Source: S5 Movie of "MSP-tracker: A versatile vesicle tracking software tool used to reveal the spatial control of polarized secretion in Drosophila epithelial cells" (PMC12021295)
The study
The authors release a labelled cargo from the endoplasmic reticulum of living Drosophila ovarian follicle cells by adding biotin (RUSH system), film its traffic, and follow vesicles with their own tracking software plus manual curation.

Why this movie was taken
It shows Cadherin 99c (Cad99c), a transmembrane protein normally found on apical microvilli, in a wild-type background. The only marker is SBP-Halo-Cad99c labelled with Halo-JF549 (grey); ER and Golgi signal can appear in this channel as well as vesicles. After a title card there are three parts: stage 8, 21 min after biotin; stage 9, 29 min; stage 9, 39 min. Left: the movie; right: the same movie with tracks of at least 1 µm net distance overlaid (red in the last frame). The paper's cross-sections have apical up, basal down. Zeiss Airyscan fast mode, 4.5 frames per second. The printed clock is in seconds (65 sec at the end); the caption says time since biotin, but it probably counts within each part. No scale bar is visible in the frames supplied.

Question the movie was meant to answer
In which directions do Cad99c vesicles move, and does this differ between the three parts?

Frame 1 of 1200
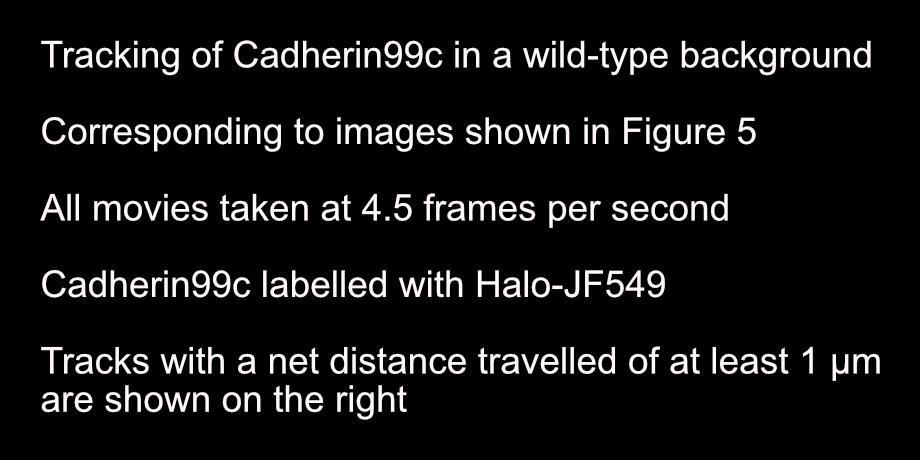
Follicle cells form a one-layer epithelium around the germline of the Drosophila egg chamber, with their apical surface facing the germline and their basal surface resting on the outer basement membrane. Cad99c normally sits on the apical microvilli, where other work shows it regulates microvillus length and supports assembly of the vitelline membrane. To get there, it is made in the ER, passes through Golgi stacks that in flies are scattered through the cytoplasm, and leaves in carriers. In these cells most microtubules are known to point their minus ends apically, so dynein could carry vesicles up and kinesins could carry them down; actin motors such as myosin V may handle delivery near the cortex.

In RUSH, an ER hook holds SBP-Halo-Cad99c until biotin frees it, turning steady secretion into a synchronised wave. The question is whether carriers head straight for the apical side or also move basally. The 1 µm net-distance cut-off favours sustained transport over local jiggling, and the parts differ in stage as well as time, so the two effects may be hard to separate.

This frame is only the title card, confirming the wild-type background and Halo-JF549 label; no cell is visible, so the state of Cad99c traffic cannot yet be judged.

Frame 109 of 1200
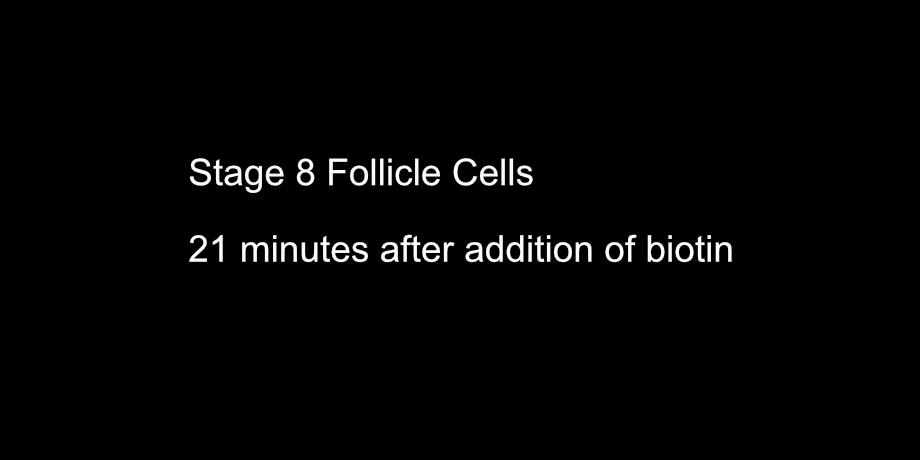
Stage 8 follicle cells, 21 minutes after biotin, are the first cells we will see, but this is still only a title card, so no Cad99c traffic has been shown.

The timing does set expectations. In other RUSH systems, cargo leaves the ER within minutes of biotin and passes through the Golgi over roughly 10 to 30 minutes, so at 21 minutes Cad99c is probably spread over several compartments: some still in the ER, much in the scattered Golgi stacks, and some in post-Golgi carriers. Large, slow bright bodies would then most likely be Golgi, and small fast spots carriers, though one marker alone cannot prove either. Stage 8 also precedes the main period of vitelline membrane secretion, which from other work begins around stage 9, so these cells may be preparing their apical surface rather than fully building it.

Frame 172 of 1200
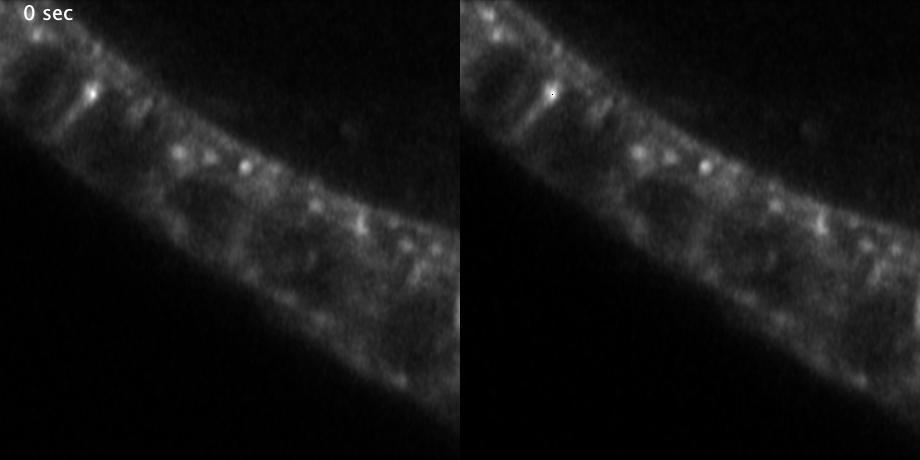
Twenty-one minutes after biotin, Cad99c in these stage 8 cells appears to be partway through the secretory pathway. A dim haze fills the cytoplasm around the dark, unlabelled nuclei and is probably cargo still in the ER, while the brightest compact bodies cluster between the nuclei and the germline-facing apical surface. These are probably Golgi stacks or large post-Golgi compartments, so much of the cargo already lies on the apical side. The apical edge shows no continuous bright band, so little Cad99c seems to have reached the microvilli.

One bright streak runs along the apical-basal axis, apparently at the boundary between two cells, and ends apically in an intense spot. It could be cargo on the lateral membrane or a compartment pressed against it.

The clock reads zero, which supports counting within each part. A single time point shows position, not direction: apical clustering could reflect dynein-driven transport or simply where the Golgi sits.

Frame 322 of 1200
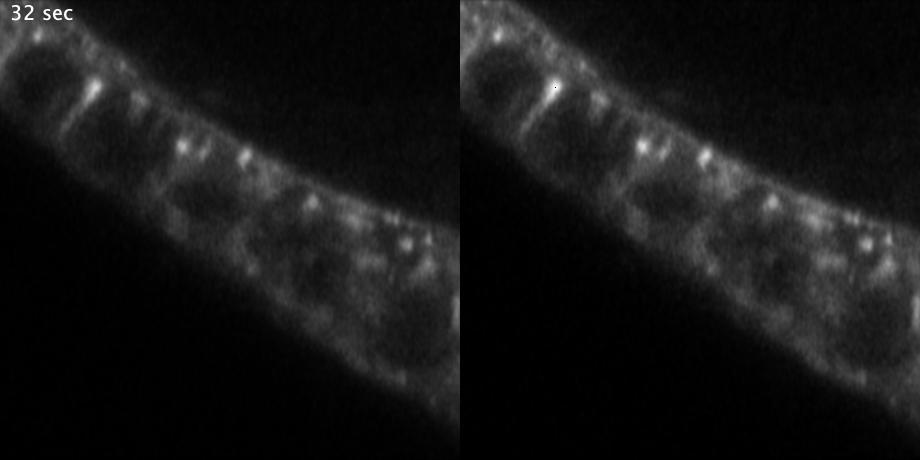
Over these 32 seconds, the stage 8 cells keep most of their visible Cad99c in nearly stationary compartments, while only about ten carriers make short runs, and these share no direction. The large apical bodies wobble and change shape but hold their places above the nuclei; one near the apical surface goes from elongated to compact, then broadens and dims. This fits Golgi stacks being reshaped or loading and releasing cargo, although a slight focus shift could also explain the dimming. Their apical clustering therefore probably reflects where these compartments sit, rather than ongoing movement of the bodies themselves.

The tracks lengthen as carriers move, so direction can be read. From 13 to 19 seconds one carrier climbs obliquely from between two nuclei to an apical body, another rises between nuclei at 12 to 14 seconds, and a third moves apically at 24 to 27 seconds. Two others go basally at nuclear level at 12 to 14 seconds, and two slide along the apical surface at 21 to 26 seconds. Opposing motors, or tracks not strictly aligned with the short cell axis, could give this mixture.

The lateral streak persists, favouring membrane or a stable compartment over a passing carrier. The apical edge gains no clear continuous band, so net delivery to microvilli remains undetected.

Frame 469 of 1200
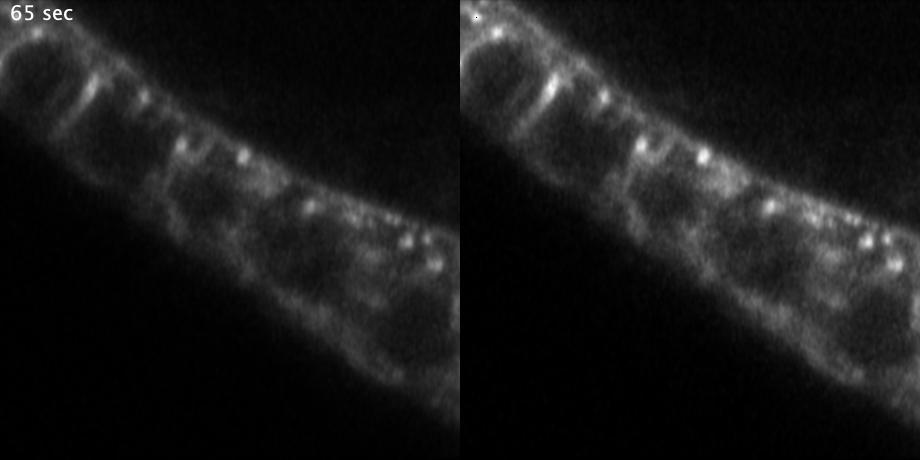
Through the end of this stage 8 sequence, Cad99c stays mostly in the same compartments above and between the nuclei, so slow remodelling still outweighs long-range transport. One body above a nucleus alternates between compact and diffuse: it is compact near 43 seconds, loosens by 50 and tightens again by 60, so this is fluctuation rather than lasting condensation. Two neighbouring apical bodies look joined by a faint bridge from about 43 seconds to the end. Both fit Golgi or post-Golgi membranes reorganising, though small focus changes could contribute.

Two carriers do travel. One climbs apically beside a nucleus at 52 to 55 seconds; at 61 to 62 seconds another, or the same one returning, runs basally from almost the point where the first ended. Transport between these nuclei is therefore possible both ways, which suggests that motors of opposite polarity share this route.

The lateral streak remains, but its apical spot barely moves and becomes broader and dimmer by about 56 to 60 seconds. Cargo may have spread along the membrane or left, so this end may be a more dynamic compartment than I suggested. No continuous apical band forms. With one run each way, these cells show no dominant direction, only persistent apical positioning of cargo.

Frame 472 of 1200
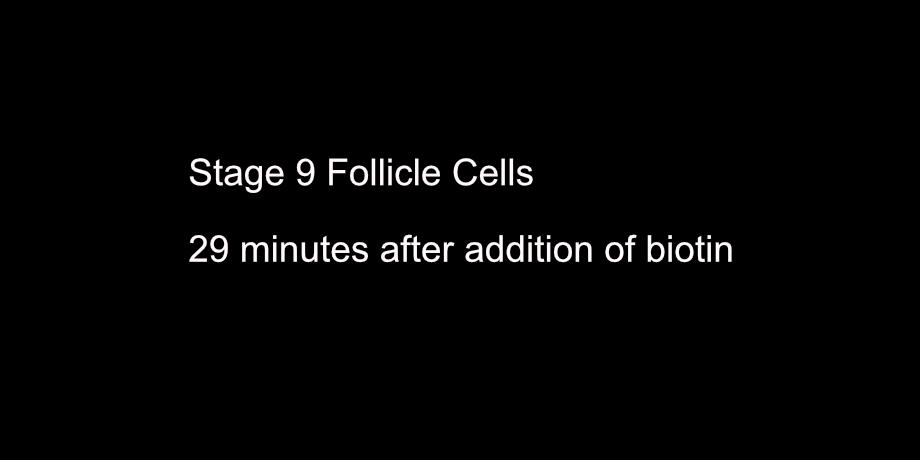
The stage 8 cells end with Cad99c still held mainly in compartments above and between the nuclei and along the lateral streak. The card now introduces stage 9 cells, 29 minutes after biotin, but shows no traffic yet.

Two things should differ in these cells. Eight more minutes of release should move cargo out of the ER and Golgi, so if the wave is advancing, the cytoplasmic haze should be weaker, small carriers more numerous and the apical edge brighter. Stage 9 is also when, from other work, most follicle cells move over the oocyte and become columnar, while vitelline membrane secretion begins. Taller cells would give carriers a longer apical-basal path, making it easier to exceed the 1 µm track threshold and to tell apical from basal runs. More tracks would therefore not by themselves prove stronger motor activity; their directions will be more informative.

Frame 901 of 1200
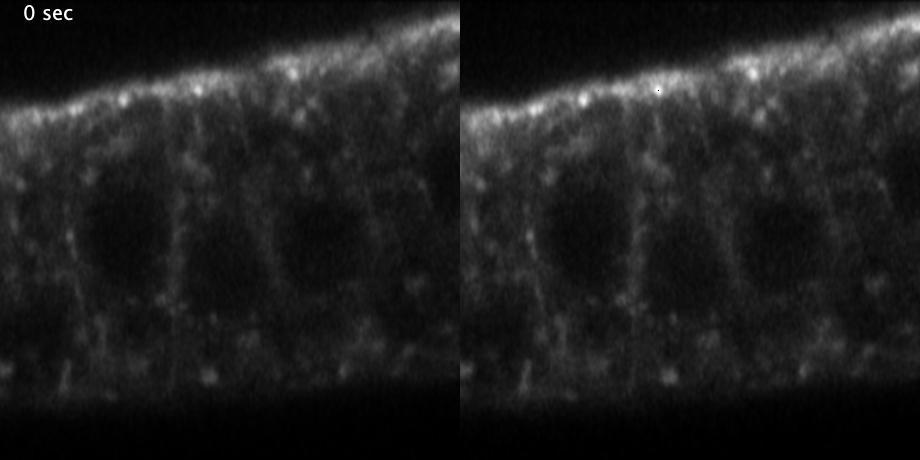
The stage 9 cells at 29 minutes, which play first, already carry Cad99c to the apical side, with a continuous bright band along the germline-facing surface from their first frame. Between this band and the nuclei the cytoplasm is crowded with large bodies, probably Golgi, and small carriers. Runs there are mostly apical: of those I can read, about fourteen go up and four go down. The longest covers about one nuclear height in 12 seconds, more than half of it in the first 3, so a fast run gives way to slow creeping. Basal movement includes a subapical spot that creeps down for some 20 seconds and a quick run beside a nucleus near the end. Dynein on apical minus ends would explain the bias, with kinesin probably pulling the minority down. The band barely changes over the minute.

In the 39-minute cells that now begin (clock again zero), the band is similarly continuous, but large bodies are fewer and the haze is weaker, as expected if the wave is leaving the ER and Golgi; these are different cells, so expression level could contribute. The band probably combines cargo in microvilli with carriers just beneath them, and its bright spots could be docked carriers or endosomes. Cad99c also outlines lateral cell boundaries, and scattered spots near the basal side show that apical enrichment does not rule out basal traffic.

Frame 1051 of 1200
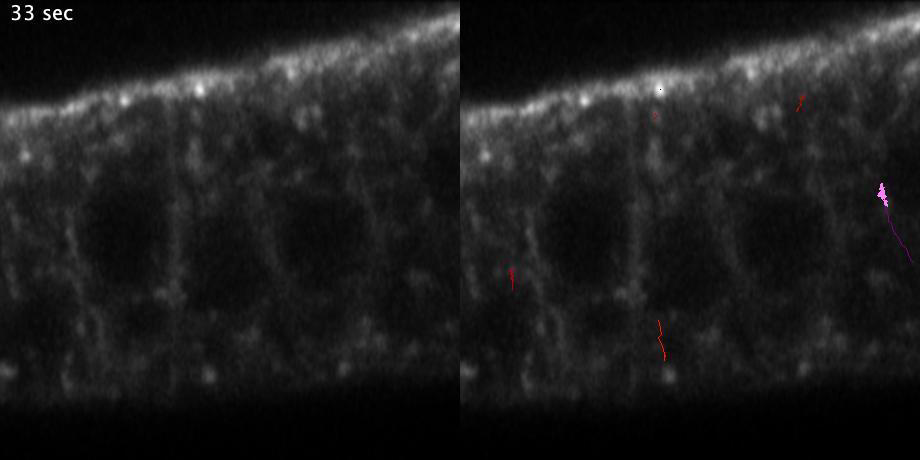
These 39-minute cells move Cad99c mainly apically along the apical-basal axis: over 33 seconds about fourteen readable runs go up and three go down. One carrier climbs beside a nucleus along a lateral boundary from 1 to 13 seconds, a subapical one creeps upward until about 29 seconds, and one below a nucleus rises through the basal cytoplasm from 30 seconds. The fastest has just started: from 31 to 33 seconds it covers roughly half a nuclear height. A slow climber at nuclear level sets off at about 27 seconds. Dynein on apically anchored minus ends would explain this, though the motor is not shown.

Basal traffic is real as well. One carrier runs more than half a nuclear height basally between 3 and 8 seconds, at a pace similar to several apical runs, and another heads toward the basal surface at 6 to 10 seconds; kinesin is the likely motor. A third spot only jitters and spreads slightly basally. Most runs last a few seconds, but some persist for 20 to 30.

The brightest spot in the apical band stays put for all 33 seconds, so a resident subapical compartment or docked carrier is likelier than one about to fuse. The band itself shows no clear gain, so delivery may be near balance with retrieval, or too slow to detect here.

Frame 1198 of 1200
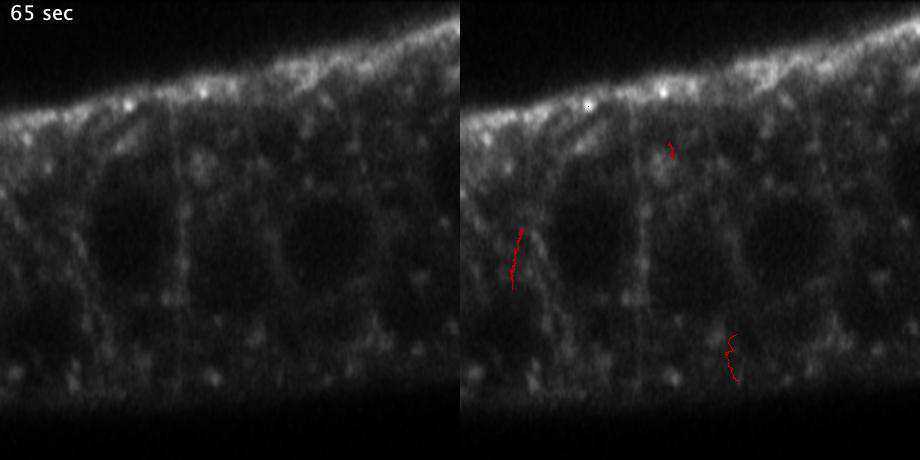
Apical traffic of Cad99c continues to the end in these stage 9 cells, but the newly starting runs now include more basal ones. Four carriers already under way keep going apically: the fast one completes about a nuclear height in 8 seconds by 38 seconds, those below a nucleus and under the apical surface finish by about 39, and the slow one at nuclear level climbs until 62 seconds, covering roughly 60% of a nuclear height in 35 seconds before stopping. Such slow progress probably reflects dynein pausing or competing with kinesin. Of the runs that begin after 33 seconds, only a short one beneath the band at 58 to 61 seconds is clearly apical. Two start under the band and creep basally, at 33 to 44 and from 55 seconds, and one heads toward the basal surface from 61 to 65. The numbers are too small to call this a real shift.

Two subapical bodies separate, then one elongates as the other dims, fitting Golgi or endosomal remodelling. Bright spots in the apical band remain in place, and the band shows no clear gain.

Overall, the 39-minute cells show about fifteen apical and six basal runs, an apical bias like that of the 29-minute cells. The stage 8 cells had fewer runs, about four apical and three basal, so no clear bias there.

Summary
Follicle cells deliver Cad99c from the ER through scattered Golgi stacks to their germline-facing apical microvilli. Other work shows mostly apical microtubule minus ends, and that dynein carries Cad99c apically in Rab11 endosomes before myosin V takes over (PMC4958304). In the stage 8 cells, 21 minutes after biotin, Cad99c stayed mainly in a cytoplasmic haze, probably ER, and in bright, probably Golgi or post-Golgi bodies between nuclei and apical surface. These bodies changed shape but barely travelled, and only about a dozen carriers made short runs, apically, basally or along the apical surface. In the stage 9 cells at 29 minutes, a continuous apical band was already present above a crowded zone of bodies and carriers, and most runs went apically. At 39 minutes, large bodies were fewer and the haze weaker, runs were still mainly apical, and a minority went basally. The band did not visibly brighten in either stage 9 part, so one minute's delivery was small or balanced by retrieval.

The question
Cad99c carriers move both apically and basally in all three parts, and the balance differs. Because tracks lengthen as carriers move, I could read about four apical and three basal runs in stage 8, fourteen and four at 29 minutes, and fifteen and six at 39 minutes; the remaining tracks were lateral or unreadable. Stage 9 cells therefore show an apical bias at both times, while stage 8 shows fewer runs and no clear bias. These are hand-read counts from one field per part, too few to separate 29 from 39 minutes or to prove that stage 8 lacks a bias. Age and time after biotin change together, and taller stage 9 cells make runs easier to detect. The study's companion movie supports dynein as the cause: its caption reports that the apical bias is lost in cells with slow dynein.

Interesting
1. Cad99c lies along lateral boundaries at both stages; the stage 8 streak lasts 65 seconds while its apical spot loses compactness. Some cargo may reach lateral membrane before the apical surface. Confidence is low, since ER squeezed beside the boundary could look similar. A membrane-impermeant Halo ligand, if it reaches the lateral space, alongside a lateral marker, would test for surface cargo.

2. Bright spots in the apical band of the 39-minute cells persist for 65 seconds, shifting only slightly along with the tissue. They may be docked carriers, endosomes or microvillar clusters. Persistence is fairly certain, identity is not. Rab11 and microvillus markers, plus photobleaching, could separate these.

3. Apical carriers differ greatly in speed. In the 39-minute cells one covers about a nuclear height in 8 seconds, while another climbs only about 60% of one in 35 seconds; at 29 minutes a single carrier runs fast for 3 seconds and then creeps. Pausing or opposing motors could explain this. The speed differences are fairly certain, the mechanism a guess. Full-rate step analysis with acute dynein or kinesin inhibition would test it.

